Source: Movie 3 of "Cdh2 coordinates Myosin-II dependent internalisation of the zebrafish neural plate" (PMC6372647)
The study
The authors use live confocal imaging and mutants to study how cells of the zebrafish neural plate, in the prospective hindbrain, behave as the plate turns into the neural keel.

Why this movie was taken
It is part of the basic description of wild-type embryos (label "wt medial np": medial neural plate); a companion movie shows the lateral zone. Cell membranes were fluorescently labelled and imaged from the dorsal side; slices 5-7 µm below the overlying enveloping layer were segmented automatically. The frames show this segmentation, not raw fluorescence: each patch is one cell's dorsal surface profile, with thin pale outlines. Grey level reports profile area: darker is smaller, lighter is larger (black = minimum, white = maximum for the movie). Individual profiles cannot always be followed from frame to frame. The red arrowhead marks the midline. Single panel, frames every 5 min, about 11-12 h post fertilisation; no printed clock or scale bar.

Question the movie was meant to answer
How do the dorsal surface profiles of medial neural plate cells behave over this period?

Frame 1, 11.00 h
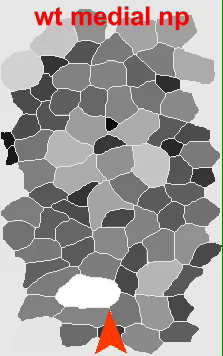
This is the dorsal face of the medial neural plate in the prospective hindbrain, the sheet that will become the neural keel, seen just beneath the enveloping layer. In other work, zebrafish neural cells converge toward the midline and move inward, forming a solid keel in which a lumen opens later, whereas amniote and frog plates bend into an open groove. In those plates, actomyosin pulling on apical junctions narrows cell apices and helps drive bending. Fish neural cells polarise fully only later, so it is less obvious whether they shrink their dorsal surfaces in a comparable way. The movie tests this by following profile area near the midline.

At the start the cells form a continuous polygonal mosaic with mostly intermediate profiles. The plate is not uniform, however: a few very small profiles, including one near the midline, sit directly beside much larger neighbours. They are scattered, with no continuous midline row of narrowed cells. The small profiles could be cells already constricting, or cells only partly crossing this optical slice; one time point cannot separate these. The single outsized profile near the arrowhead may be a cell rounded for division, or neighbours merged by segmentation. No folding can be judged from this surface view.

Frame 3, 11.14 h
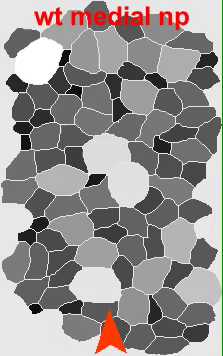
Individual medial cells are now reducing their dorsal surface one by one, while neighbours stay broad or enlarge. Near the midline, the tiny profile noted at the start shrinks almost to a point, and the small cell just behind it narrows to about a third of its area over the same 5 min; neither can be identified at the next time point. This stepwise loss favours active narrowing over cells that merely happened to be partly sectioned. It probably reflects actomyosin pulling at the surface as the cells move inward, although cells sinking out of the slice without constricting would look similar. More very small profiles now appear, still scattered, including on the flanks, rather than forming a continuous midline furrow.

A few cells do the opposite, becoming broad and smoothly rounded, which suggests mitotic rounding; no division is resolved. The outsized cell near the arrowhead persists with a coherent outline: its area dips by about 15% and then partly recovers, so a one-frame segmentation merge is less likely.

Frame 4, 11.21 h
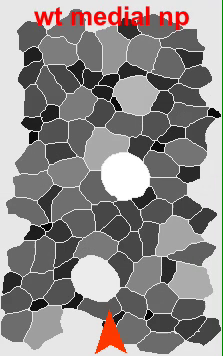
Surface narrowing is becoming a shared behaviour among neighbouring medial cells. Toward the end of the plate away from the arrowhead, beside the midline, at least two previously mid-sized cells shrink to small profiles, and two already small cells next to them shrink further, one to a sliver. This modifies the earlier one-by-one picture: cells still differ in timing, but small profiles now also cluster, though not in a continuous midline row. The tiny cell between the two big central cells can no longer be found, and the plate shifts toward smaller profiles overall. Because the narrowing cells stay in contact with their neighbours, actomyosin-driven constriction remains plausible, but sinking of tapered cells is not excluded.

Against this trend, one central cell and the outsized cell near the arrowhead have become smooth and nearly circular, which strengthens the case for mitotic rounding. The giant flank cell is replaced by much smaller profiles; division is possible but unresolved.

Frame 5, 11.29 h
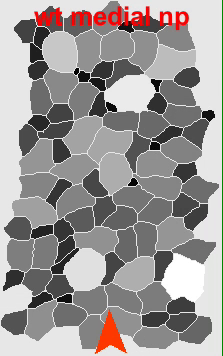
Medial cells keep losing dorsal surface individually, and the surface they give up is quickly taken over by neighbours. Beside the big central cell, a small wedge-shaped cell narrows almost to a point, and one flanking the other large cell farther from the arrowhead does the same. In the small-cell cluster beside that cell, at least two profiles shrink further, while two tiny profiles near the arrowhead can no longer be found.

The giant central cell drops to roughly half its area and becomes oval, while adjacent cells broaden into the vacated space. This reversal fits a transient mitotic rounding, but no clear daughter pair appears, so division or movement out of the slice both remain possible. A distal cell and one on the flank now swell, probably rounding in turn.

The plate looks paler overall only because the grey is rescaled to the largest profile in each frame, and that profile has shrunk. By outline, the typical cell area barely changes over these 5 min, so the earlier shift toward smaller profiles pauses but is not undone. Narrowing remains local and asynchronous.

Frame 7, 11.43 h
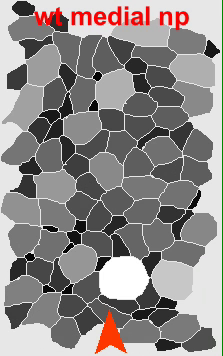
Medial cells continue to give up dorsal surface gradually. Close to the outsized rounded cell near the arrowhead, several small cells on its flank side shrink step by step; one becomes a thin sliver while its neighbours keep full-sized profiles. Farther along, a tiny cell shrinks to a dot and is then lost, and the one beside the central oval cell also disappears, the surrounding cells closing over without a gap. Progressive loss in connected cells fits actomyosin constriction, though sinking tapered cells would still look similar.

Enlargement is also transient and staggered. A fairly large cell at the midline near the arrowhead expands its profile by about two-thirds within 10 min and becomes circular, while the rounded cell beside it and the far central cell shrink. The cell wedged between the two rounded cells narrows sharply, to about a third of its area, so some shrinkage may be passive squeezing. Mitotic rounding remains likely for the swelling, but the shrinking cells show no clear daughter pairs; any division perpendicular to the surface would hide one daughter below this slice.

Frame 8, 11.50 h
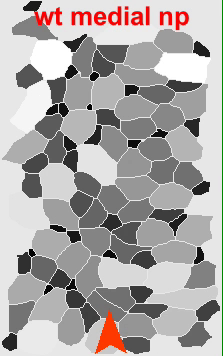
Medial cells keep losing dorsal surface cell by cell. A row of three tiny profiles beside the midline is reduced to one. Of the two small cells flanking the far central cell, one shrinks to a dot while the other hardly changes, and just toward the flank two wedge-shaped cells lose about half their surface. Neighbours stay in contact around each shrinking or lost profile, as expected if constriction, sinking or both remove cells from the surface; the cell that holds its size shows that even adjacent small cells are not in step.

Rounding reverses quickly. The near-circular midline cell by the arrowhead loses roughly a third of its area and flattens against its rounded neighbour. The two now share a broad border, pushing apart the small cells that nearly met between them; such neighbour exchange would suit convergence, but may simply follow the loss of rounding. These paired profiles occupy the two earlier cells' positions, so they need not be daughters; an elongated new profile behind them is of unclear origin. A flank cell far from the arrowhead now rounds up, probably for mitosis. The overall paling again exceeds any area change, so it is not general expansion.

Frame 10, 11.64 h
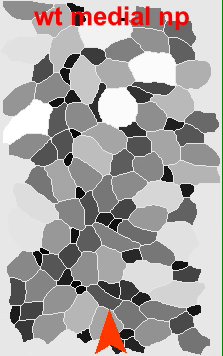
Medial cells keep narrowing over successive time points. In mid-plate, beside the midline, one mid-sized cell shrinks to a small profile and then to a dot within about 10 min, and an adjacent pair of cells also ends up smaller. Nearer the arrowhead, a half-moon cell collapses to a point where its neighbours meet, then is gone. Contact with neighbours is retained, which still suits actomyosin constriction combined with inward movement. Many of the smallest profiles now form a loose, broken chain parallel to the midline on one side, less scattered than at the start but not a continuous row.

Rounding recurs elsewhere: a cell far from the arrowhead expands by about 70% and becomes circular within 5 min, probably entering mitosis, and then stays round while starting to shrink. A cell beside it loses about a quarter of its area as it is moulded into a thin crescent, strengthening the case that some narrowing is passive squeezing. Meanwhile the midline cell near the arrowhead returns to ordinary size, and the far central cell deflates. Neither gives a clear daughter pair, so division remains unproven.

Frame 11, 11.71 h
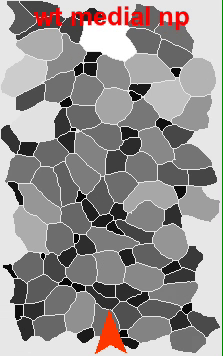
Narrowing of medial cells now continues even where rounded neighbours are relaxing, which weakens passive squeezing as its only cause. The round cell far from the arrowhead loses about 15% of its area, yet the crescent moulded around it disappears instead of recovering, and the round cell meets the neighbour beyond. Two slim cells between it and another large, shrinking cell also lose half or more of their surface. Persistent actomyosin constriction or sinking out of the slice explains this better.

Narrowing also occurs in small groups. Beside the midline, a dot-sized cell has nearly vanished while two adjoining mid-sized cells contract, and a short file across the midline narrows together. In mid-plate, two more cells shrink sharply and join a small cluster, whose tiniest members do not shrink further; it is still not a continuous furrow.

A flank cell farther from the arrowhead enlarges and becomes circular, probably entering mitosis; no daughter pair is evident. The overall darkening exceeds the area changes, so it cannot be read as plate-wide constriction.

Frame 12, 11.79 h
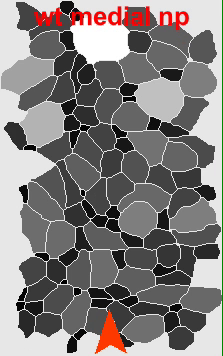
Medial cells narrow together away from the arrowhead: beside the midline, several mid-sized neighbours lose surface over 5 min, a wedge becomes a sliver, and the adjoining dark cell contracts. This makes narrowing more regional than the earlier scattered events, and in mid-plate most of the small-cell cluster shrinks further. Very small profiles now make up about 28% of cells close to the midline but 13% of those farther out. They touch one another no more often than their number predicts, however, so a shared medial tendency to narrow is better supported than one cell triggering the next. Because these cells stay connected, actomyosin constriction is plausible, though collective sinking below the slice would look alike. Narrowing is not uniform: a dot beside the wedge broadens slightly, so small profiles do not always vanish.

The distal round cell relaxes into a narrower oval, while the cell cupped by a crescent in mid-plate rounds up, probably for mitosis. On its flank side, the previously circular cell is replaced by two adjoining profiles of roughly similar combined area, the best candidate yet for a daughter pair, although lineage cannot be confirmed. The general darkening again exceeds the area loss.

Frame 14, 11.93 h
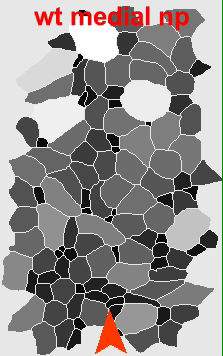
Medial narrowing is now coupled to the plate drawing together across the midline. Away from the arrowhead, the file of small cells beside the large flank cell shrinks over the first 5 min, and by the next time point most of it can no longer be found, including the wedge and its adjoining dot; only two tiny profiles remain near its distal end. The large cell closes directly onto a cell nearer the midline, and the large cell on the other side shifts inward too, so the tissue between them falls steadily to about half its width. Stepwise narrowing, then loss without a gap, suits actomyosin constriction followed by inward movement, although flank cells pushing medially could also squeeze these cells below the slice.

Nearer the arrowhead, small profiles now adjoin in a band across the midline. Rounding elsewhere is again brief: at the opposite end of the plate, one cell beside the giant distal profile rounds and then slims within 10 min, while the mid-plate circular cell relaxes to an oval of about two-thirds its area, with no clear daughter pair. The paling again exceeds any area gain.

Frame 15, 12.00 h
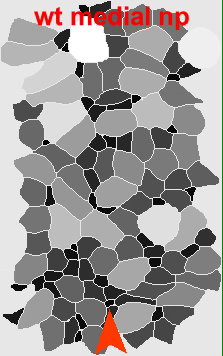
Medial cells keep narrowing and losing surface contact with their neighbours, and flank cells close in behind them. In mid-plate, a slim, tapered cell that separated two broad cells loses almost all its surface, and those two now share a long border. Away from the arrowhead, a mid-sized cell beside the midline apparently collapses to a wedge within 5 min, letting a flank cell reach a more medial one. Constriction with inward movement explains both, although such abrupt losses could also reflect sinking below the slice.

Some compression looks reversible. The large circular cell across the midline deflates by roughly a third and becomes polygonal; the two small profiles beside it apparently stretch into its space and nearly double in area. This supports passive squeezing for that pair, not for all narrowing. No clear daughter pair appears. Nearer the arrowhead, another cell swells to a circle, probably entering mitosis, and indents its flank neighbour. The general paling again exceeds area change.

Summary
The medial neural plate behaves as a connected sheet whose cells give up dorsal surface individually while their neighbours close in. At 11.00 h the cells form a mosaic of mostly intermediate profiles with a few scattered small ones. By 11.07-11.14 h, small profiles shrink stepwise to dots and can no longer be found; neighbours seal each site without a gap. At 11.50 h tiny profiles remain interspersed among broad cells. By 11.79 h they form clusters and broken files beside the midline, and around 11.93 h flank cells draw medially as one such file is lost. At 12.00 h groups of small profiles lie near the arrowhead and along the midline, but never as one continuous furrow. Throughout, other cells swell, become circular and relax, probably rounding for mitosis. The likely mechanism is actomyosin constriction coupled to inward movement. Neither myosin nor depth is shown here, but a companion transverse movie shows strong myosin at the medial dorsal surface. Other work on this plate finds that cells internalise individually, mostly near the midline, and that many shrink while pulsing every 2-3 min, too fast to see at 5-min intervals (PMC12509490).

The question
Medial cells progressively narrow their dorsal profiles, many to near-disappearance, but asynchronously and without becoming uniformly small. From 11.00 to 12.00 h the median profile falls by about 36%, and profiles below roughly 30% of the starting median rise from 4% to 26% of cells. The largest tenth start at about the same size throughout (9% lower at the end). About 72 profiles become about 102 in an unchanged total area, so cells arriving by convergence, division or from outside the slice outnumber those lost. In the companion lateral movie the median does not fall and tiny profiles stay at 6% or less, so the shrinkage is a medial behaviour. The movie shows the population change clearly, but not each cell's trajectory, since tracking is incomplete and the slice is fixed in depth. Grey is rescaled to the largest profile in each frame, so overall paling and darkening carry no biology. Constriction before internalisation is the favoured reading; sinking of tapered cells is not excluded.

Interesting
First, rounding cells deform their neighbours. A crescent moulded around one disappeared as it relaxed (11.71 h), whereas two compressed profiles apparently re-expanded (12.00 h). Rounding might sometimes help push cells inward. Mitotic identity is likely, the effect uncertain; label chromatin and block division, then measure profile loss.

Second, small profiles become concentrated medially. At 11.00-11.29 h they are about as common near the midline as farther out; at 11.71-12.00 h they make up about 37% of cells near the midline and 26% elsewhere. Yet they touch one another no more often than chance predicts, so the visible clusters do not show that constricting cells recruit their neighbours; a midline-wide signal or arrival at the midline could suffice. Confidence is moderate in one embryo. Image myosin in tracked cells, and disturb cadherin in mosaics; in the companion cdh2 mutant movie small profiles are spread across the plate.

Third, loss of small profiles brings formerly separated cells together, including flank and medial cells (11.93-12.00 h). Internalisation could thus narrow the plate by removing surface cells as well as by rearrangement. The new contacts are fairly clear, the cause is not; track sparsely labelled cells in depth, and test whether laser-blocking lateral cells stops medial narrowing.

